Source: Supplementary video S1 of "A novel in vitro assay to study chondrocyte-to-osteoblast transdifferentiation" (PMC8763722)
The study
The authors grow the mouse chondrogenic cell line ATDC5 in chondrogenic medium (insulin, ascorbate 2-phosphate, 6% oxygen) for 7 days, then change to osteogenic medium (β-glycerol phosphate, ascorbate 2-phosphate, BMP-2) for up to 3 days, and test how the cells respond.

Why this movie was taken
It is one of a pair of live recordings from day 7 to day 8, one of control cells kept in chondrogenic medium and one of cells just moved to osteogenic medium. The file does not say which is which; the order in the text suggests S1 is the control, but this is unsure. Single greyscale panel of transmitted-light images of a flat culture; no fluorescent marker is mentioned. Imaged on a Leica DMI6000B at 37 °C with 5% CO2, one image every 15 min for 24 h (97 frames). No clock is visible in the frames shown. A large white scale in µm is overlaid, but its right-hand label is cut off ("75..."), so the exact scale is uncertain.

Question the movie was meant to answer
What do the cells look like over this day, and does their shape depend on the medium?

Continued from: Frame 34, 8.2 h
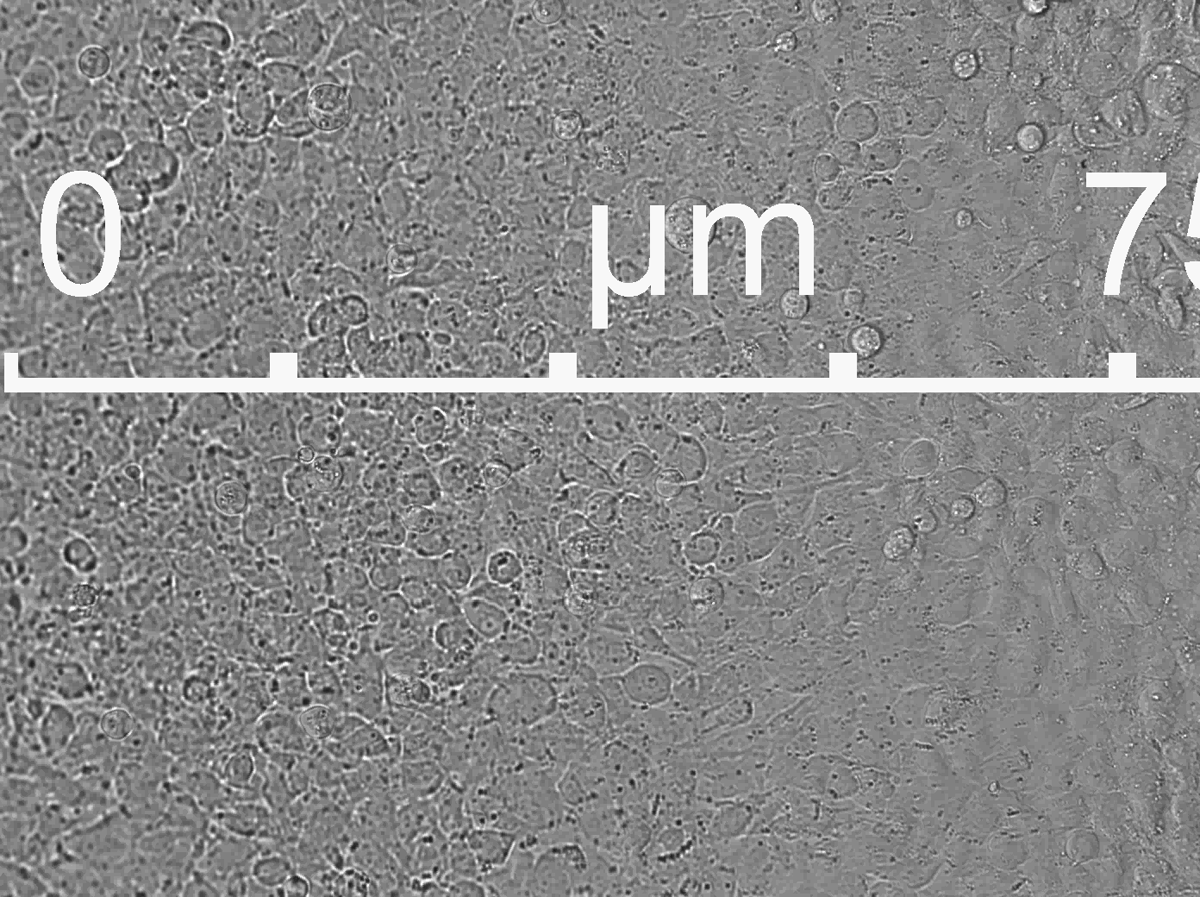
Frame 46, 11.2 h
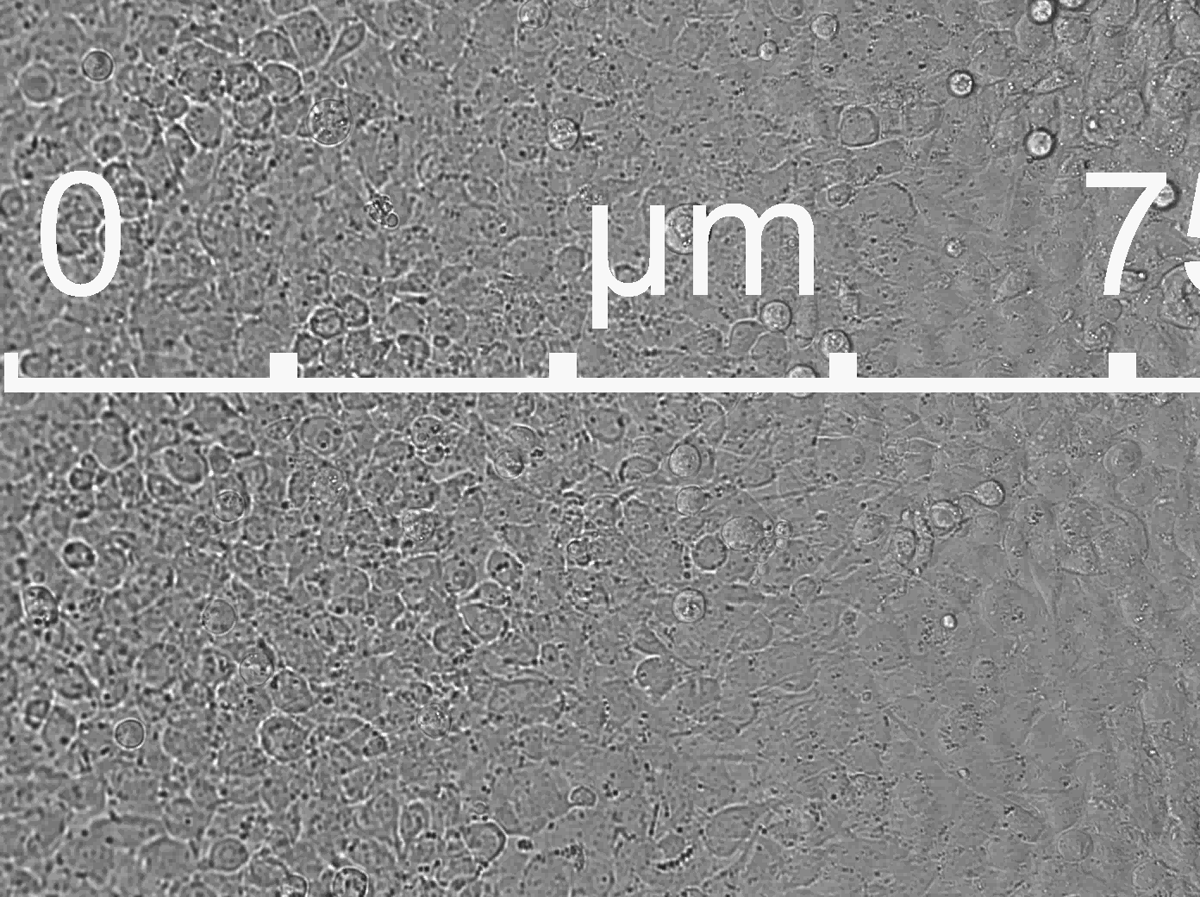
Loosely attached cells rearrange and a few probably die, while the sheet beneath keeps its layout. The sphere above the bar slides by about its own diameter toward the scale's zero, mostly after 9.2 h, without a protrusion, so tugging or displacement by cells beneath it remains likelier than crawling.

The row of four below the bar does not hold together as I had suggested. Its outermost cell stays round, but by 10.2-11.2 h the middle pair is rearranged and the grainy end cell fades to faint outlines, through flattening, detachment or breakdown.

Mid-sheet, several rounded cells stand out by 11.2 h, though sharper focus could contribute. Toward the zero, a bubbly cluster probably represents apoptotic bodies; a tiny refractile body seen below the row from 10.8 h could be another or drifting debris. The old dark clump is no longer distinct, but clearance is unproven. I see no clear division, and nothing here identifies the medium.

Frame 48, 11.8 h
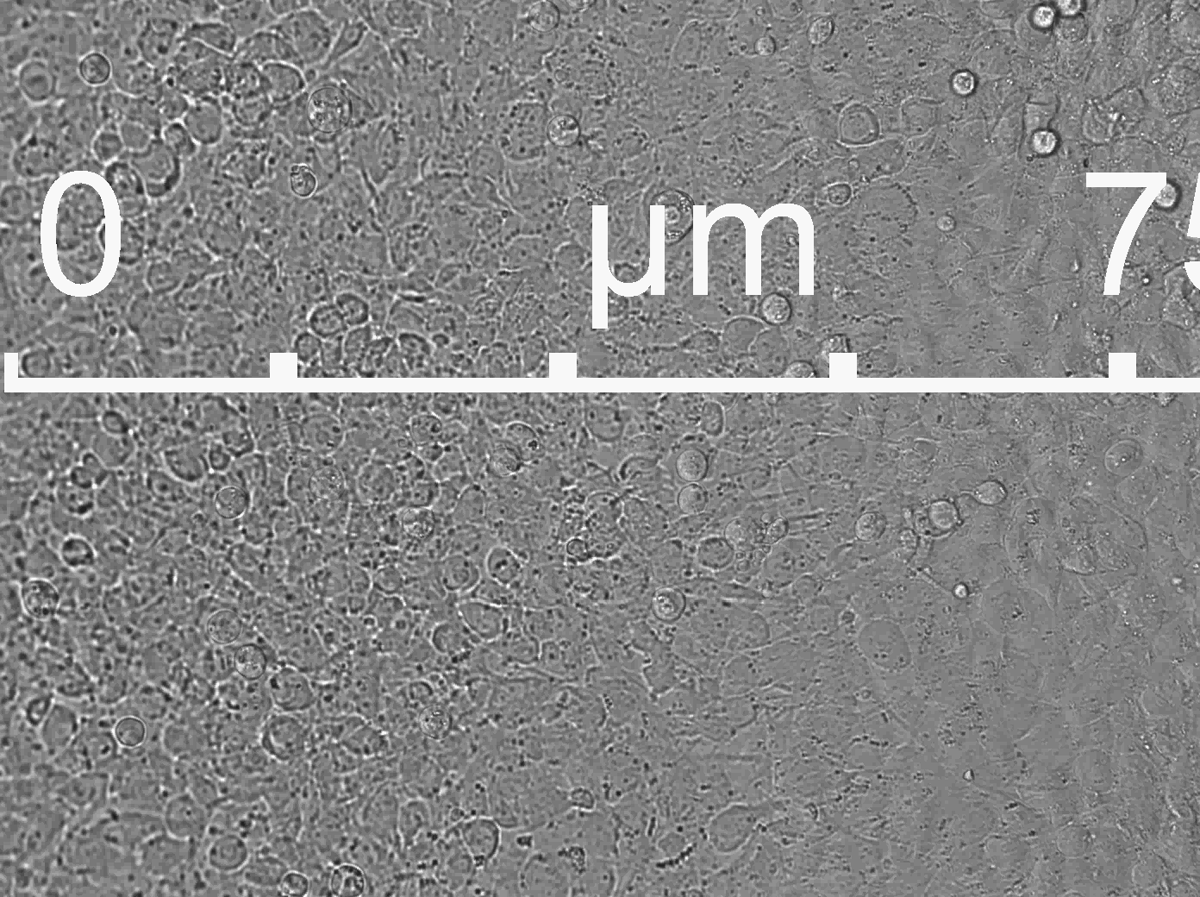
A rounded cell near the scale's zero seems to be blebbing rather than already broken into pieces. The bubbly cluster I called apoptotic bodies moves about two of its own diameters toward the zero and, by 11.8 h, is a compact, smooth-rimmed oval cell. If it is the same body, that weakens my earlier reading, since separate apoptotic bodies would not normally rejoin. Actomyosin pressure can push blebs out and pull them back in a living cell, but early death remains possible.

Below the bar, the outermost row cell is teardrop-shaped and stays joined to its neighbour by a thin strand, probably a retraction fibre or matrix. The opposite end cell again has a clear round rim, so my suggestion that it detached or broke down was premature. The tiny refractile body shifts back and forth, fitting loosely tethered debris.

Mid-sheet, a large sphere loses its smooth outline and becomes a grainy patch, by collapse or flattening. The underlying sheet barely changes, leaving the medium undetermined.

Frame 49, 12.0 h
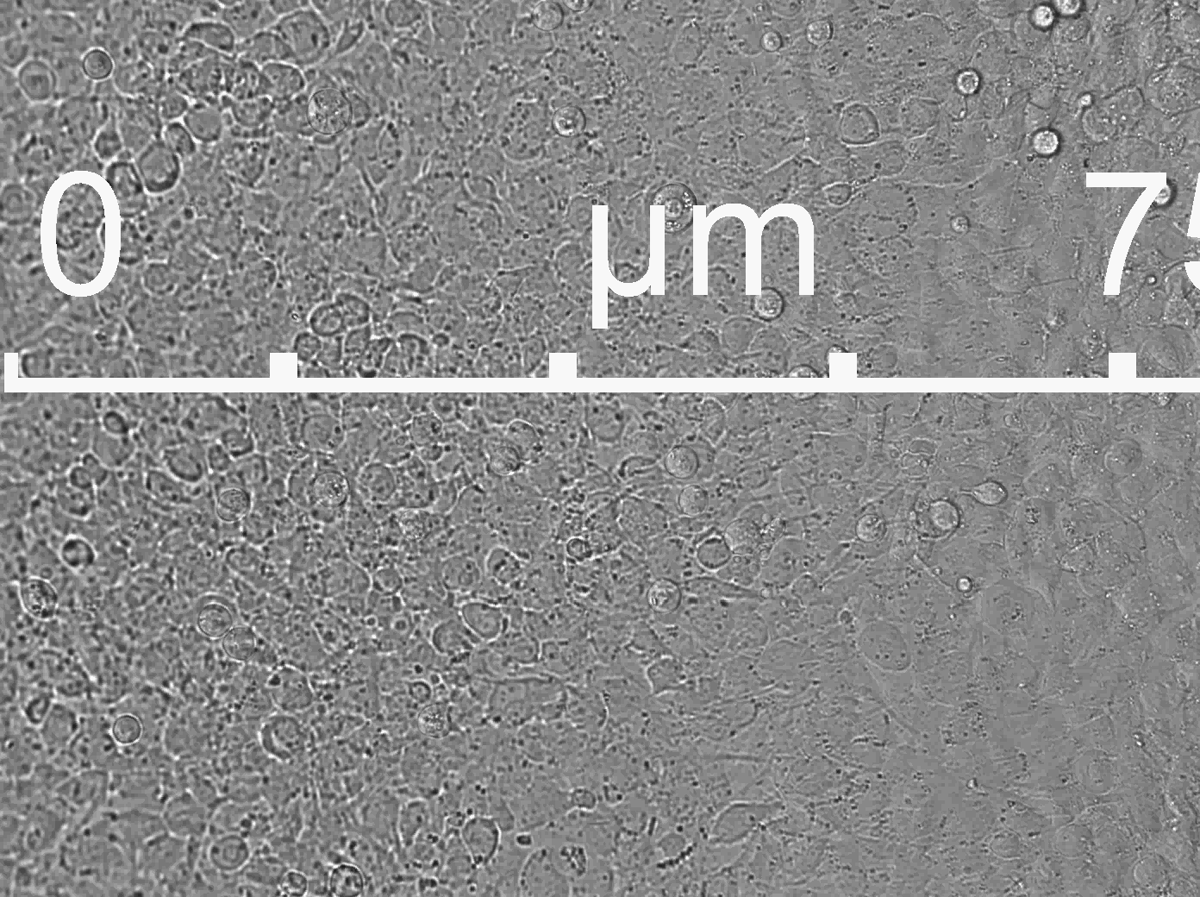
The most weakly attached cells keep shifting or leaving while the sheet beneath holds. The compact oval cell near the scale's zero is gone from its place by 12.0 h, with no spread outline in its stead, so it probably detached. Together with its earlier travel, this makes my living-blebbing reading less secure: a dying cell or floating cluster fits as well.

Below the bar, two smooth round cells that touched now have a narrow gap between them, mainly because one slid away without a protrusion, which again suggests passive displacement. The small oval cell beside the larger grainy one loses its rim and becomes an irregular granular clump, probably early apoptotic fragmentation, though defocus could contribute.

Nearer the teardrop cell, a faint oval outline now looks like two abutting lobes with granules. Cytokinesis is possible, but so are blebbing and overlapping cells; two lasting, spreading daughters would support it. The teardrop cell keeps its tether, and the medium remains undetermined.

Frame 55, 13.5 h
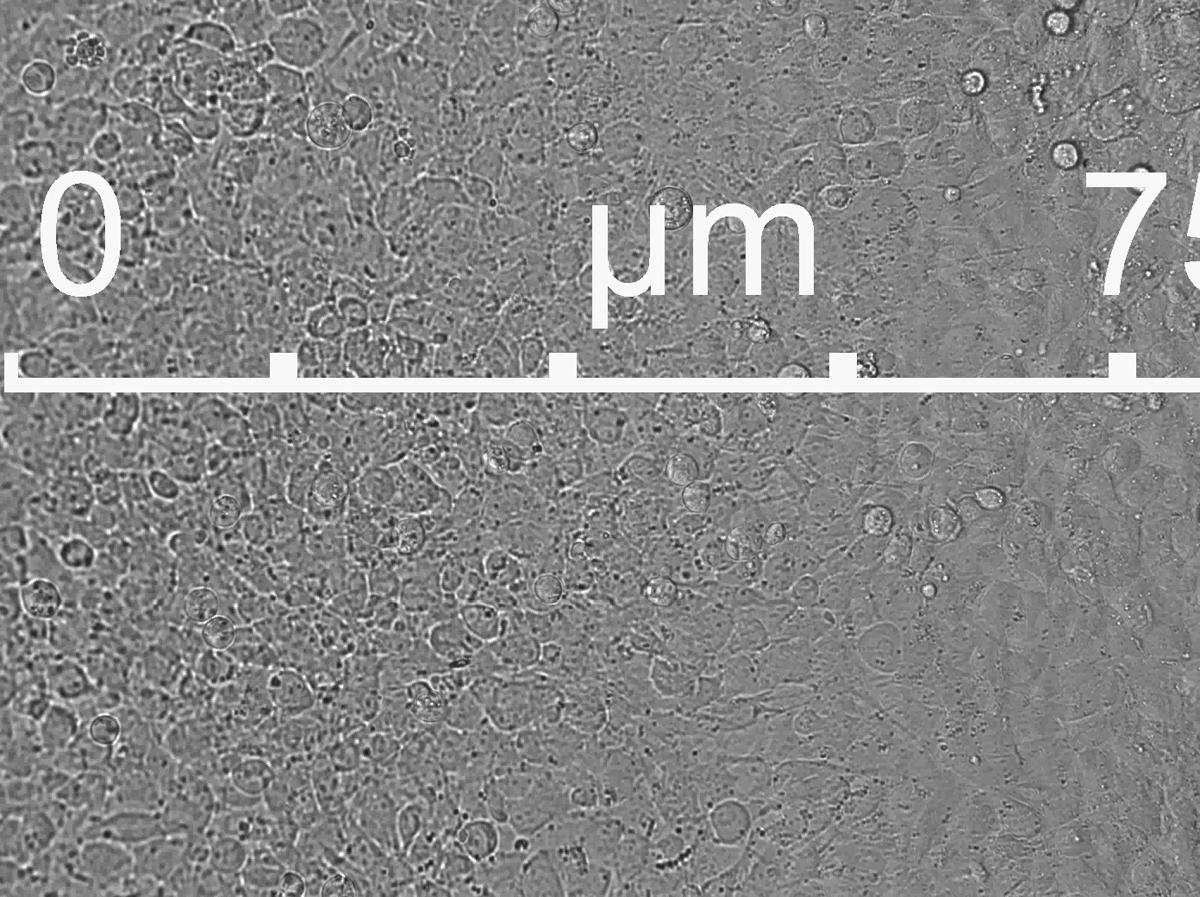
At least one weakly attached cell now appears to be dying. The sphere above the bar, which had slid across the sheet while staying smooth, abruptly becomes bubbly between 12.2 and 12.5 h, then stays a lumpy, grainy body to 13.5 h. Onset within 15 minutes followed by an hour without recovery fits apoptotic blebbing, probably driven by caspase-activated ROCK contracting the cortex; reversible blebbing is less likely but not excluded. A second bubbly cluster appears beside the bar at 13.0 h, and by 13.5 h a rosette lies near the zero. Their parent cells were not followed, so these could be fragments carried in from elsewhere.

The supposed two-lobed cell near the teardrop cell resolves into one round outline from 12.2 h, so my cytokinesis suggestion is no longer supported. The teardrop cell becomes lemon-shaped and sits slightly closer to its tethered neighbour, perhaps through tension in the strand. The underlying sheet keeps its layout, so these scattered deaths do not identify the medium.

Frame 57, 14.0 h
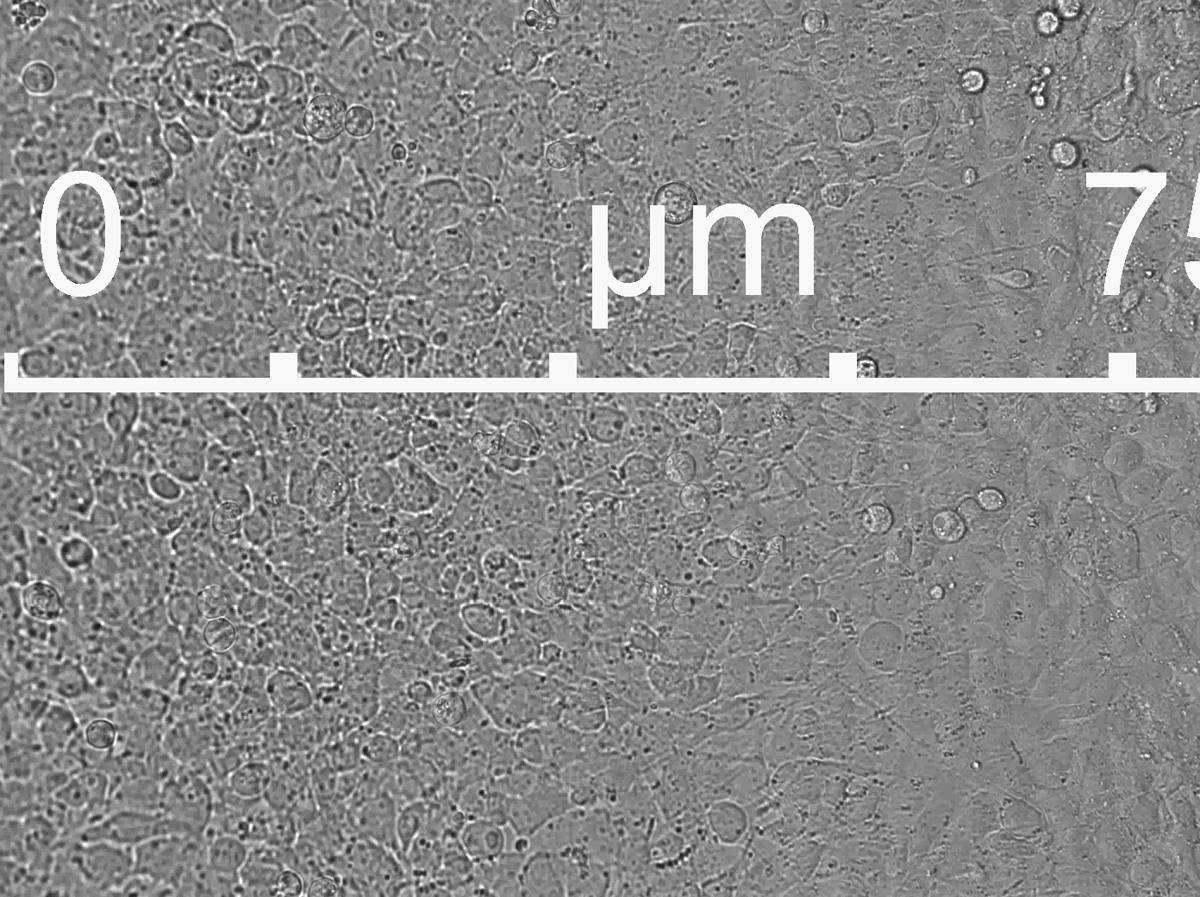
Loosely held cells keep slipping away while the sheet beneath stays in place. The lumpy body above the bar, which I took for an apoptotic cell, is gone from its spot by 13.8 h and leaves only faint outlines of the layer. A dead cell losing its last adhesions would do this, though its departure means the absence of recovery can no longer be tested. The rosette near the zero travels about two diameters toward the upper corner with its beads still clustered, so its fragments probably remain joined by membrane or matrix.

Below the bar, the lemon-shaped cell becomes rounder without moving much, which fits its tether shortening or releasing, while its partner stays close.

Below the scale's far label, a faint oval cell sharpens into a tadpole shape with a thin tail. It may be rounding up and trailing a retraction fibre, but focus could also reveal an existing spindle cell. No division is clear, and the medium remains unidentified.

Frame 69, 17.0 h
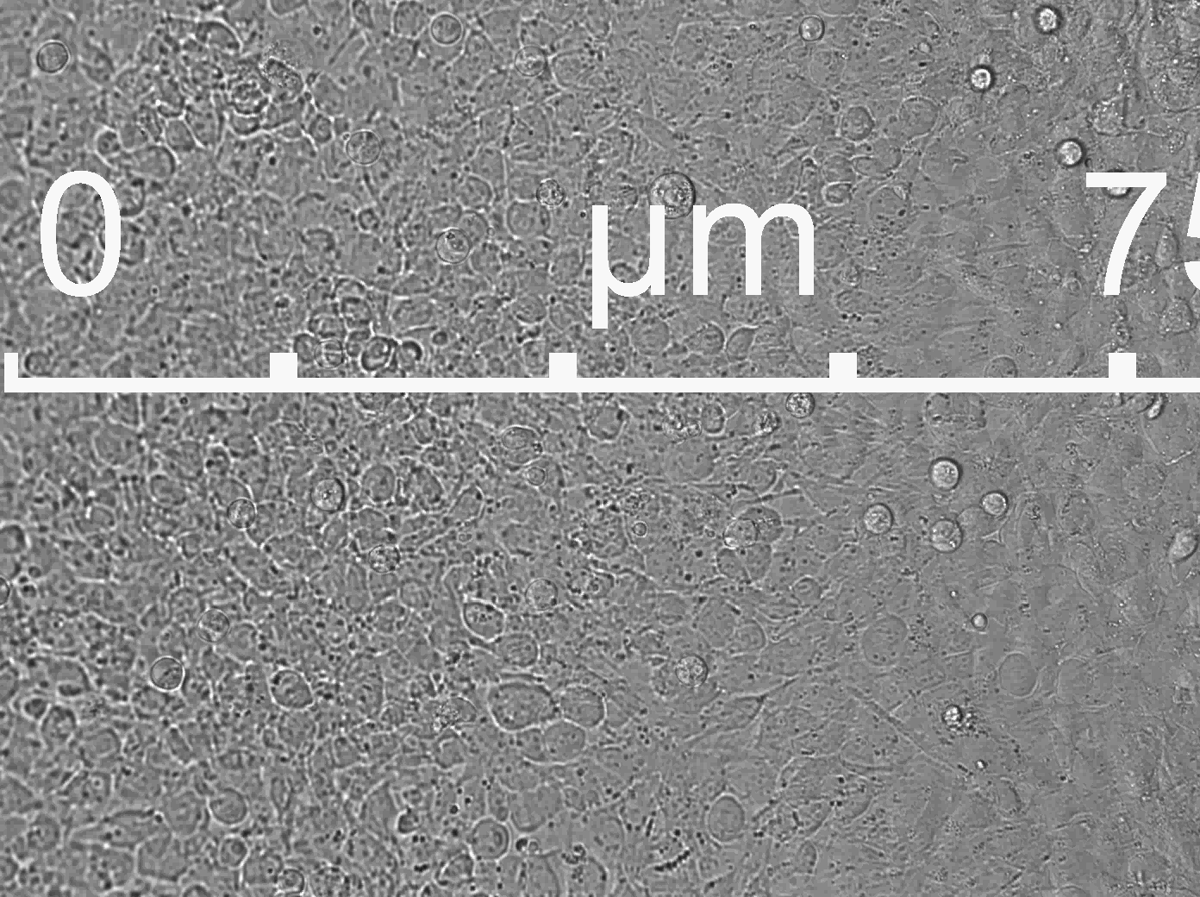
Single cells are still changing their adhesion in both directions, and two more probably die, while the sheet stays in place. Below the bar, next to the persistent round cells, a cell appears at 14.5 h with two pointed ends and is nearly spherical by 15.0 h, as if it pulled in its last attachments as cortical tension rose. It is still undivided at 17.0 h, longer than an ordinary mitosis, so loosening or failing adhesion is likelier than division. It could also have drifted in before rounding.

The tadpole-shaped cell does not round up as I suggested. It fades from 15.0 h and is no longer distinct by 15.5 h, probably by flattening, though focus could hide it.

Mid-sheet, just below the bar, the two smooth round cells that had touched break down in turn. The smaller is lobed by 15.8 h and the larger by 16.0 h; the larger stays bubbly for most of an hour and is gone by 17.0 h. Prolonged blebbing without two respreading daughters fits apoptosis. A grainy cluster above the bar shrinks and is gone by about 16.0 h, and another, low on the far side from 15.0 h, ends as a compact body among fragments, both probably late apoptosis. Spindle cells persist, so the medium remains undetermined.

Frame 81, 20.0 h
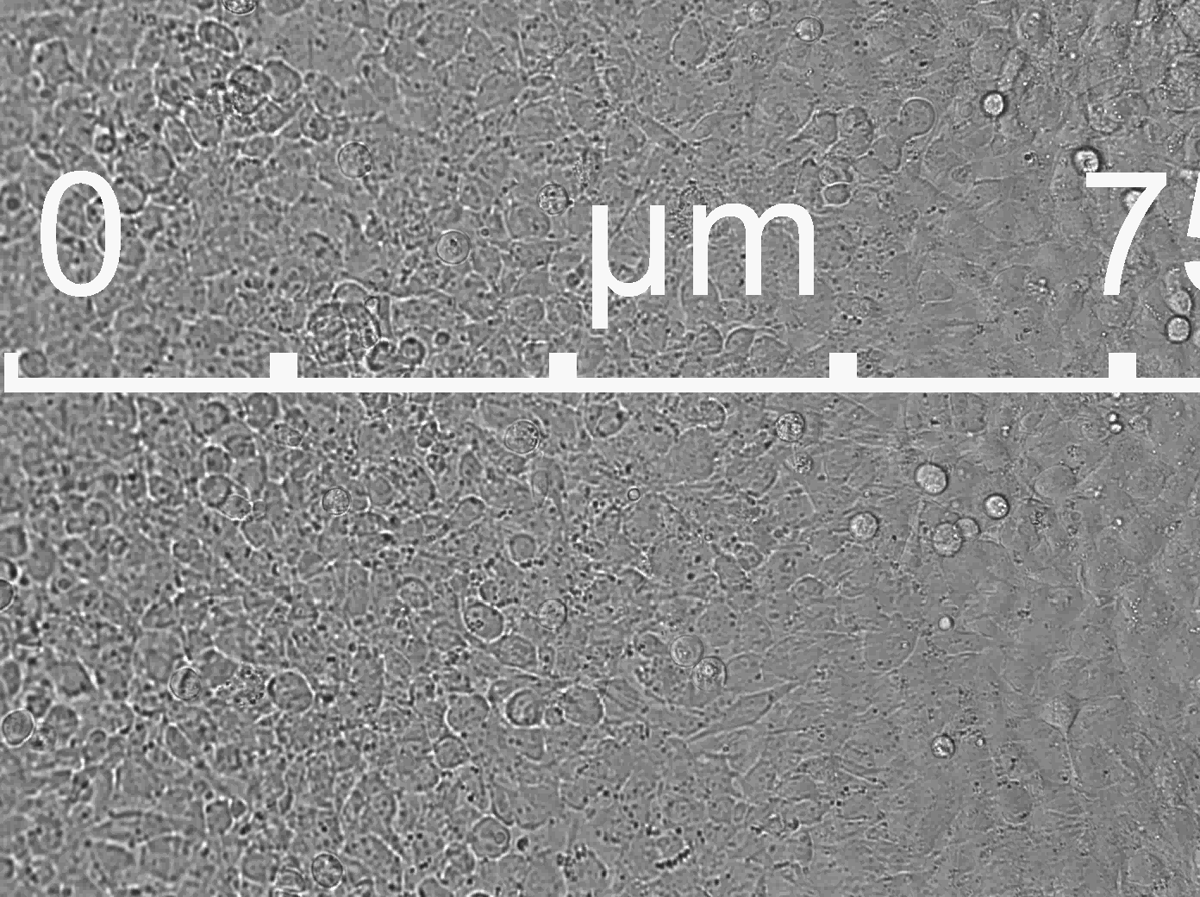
One embedded cell probably divides while others round out of an otherwise stable layer. Below the bar in mid-sheet, a large oval cell with an even rim loses its outline at 18.0 h, and at 18.2 h two smaller cells fill its place with a straight border between them. They are separate and rounded by 18.8-19.0 h and still neighbours at 19.8 h. One cell replaced within 30 minutes by two that stay is best explained by cytokinesis, although no chromosomes are visible.

At the far edge beside the bar, a spindle- or lemon-shaped cell, clear from 17.5-18.0 h, draws in its pointed ends and is a small sphere by 19.5-20.0 h. Against the lowest of the four round cells below the bar, a pointed body appears by 19.0 h and is rounder by 20.0 h. Both fit lost adhesion while cortical actomyosin pulls the cell in. The four cells themselves stay undivided, which further weakens mitosis as the cause of their rounding.

Mid-sheet, a tapered cell beside a persistent grainy round one also pulls in, is oval by 19.0 h and smooth and round by 20.0 h, so this touching pair is two neighbours and not two daughters. Below the bar on the far side, an elongated refractile body breaks into beads by 18.0 h, probably apoptotic fragmentation. Spindle cells persist, so the medium remains undetermined.

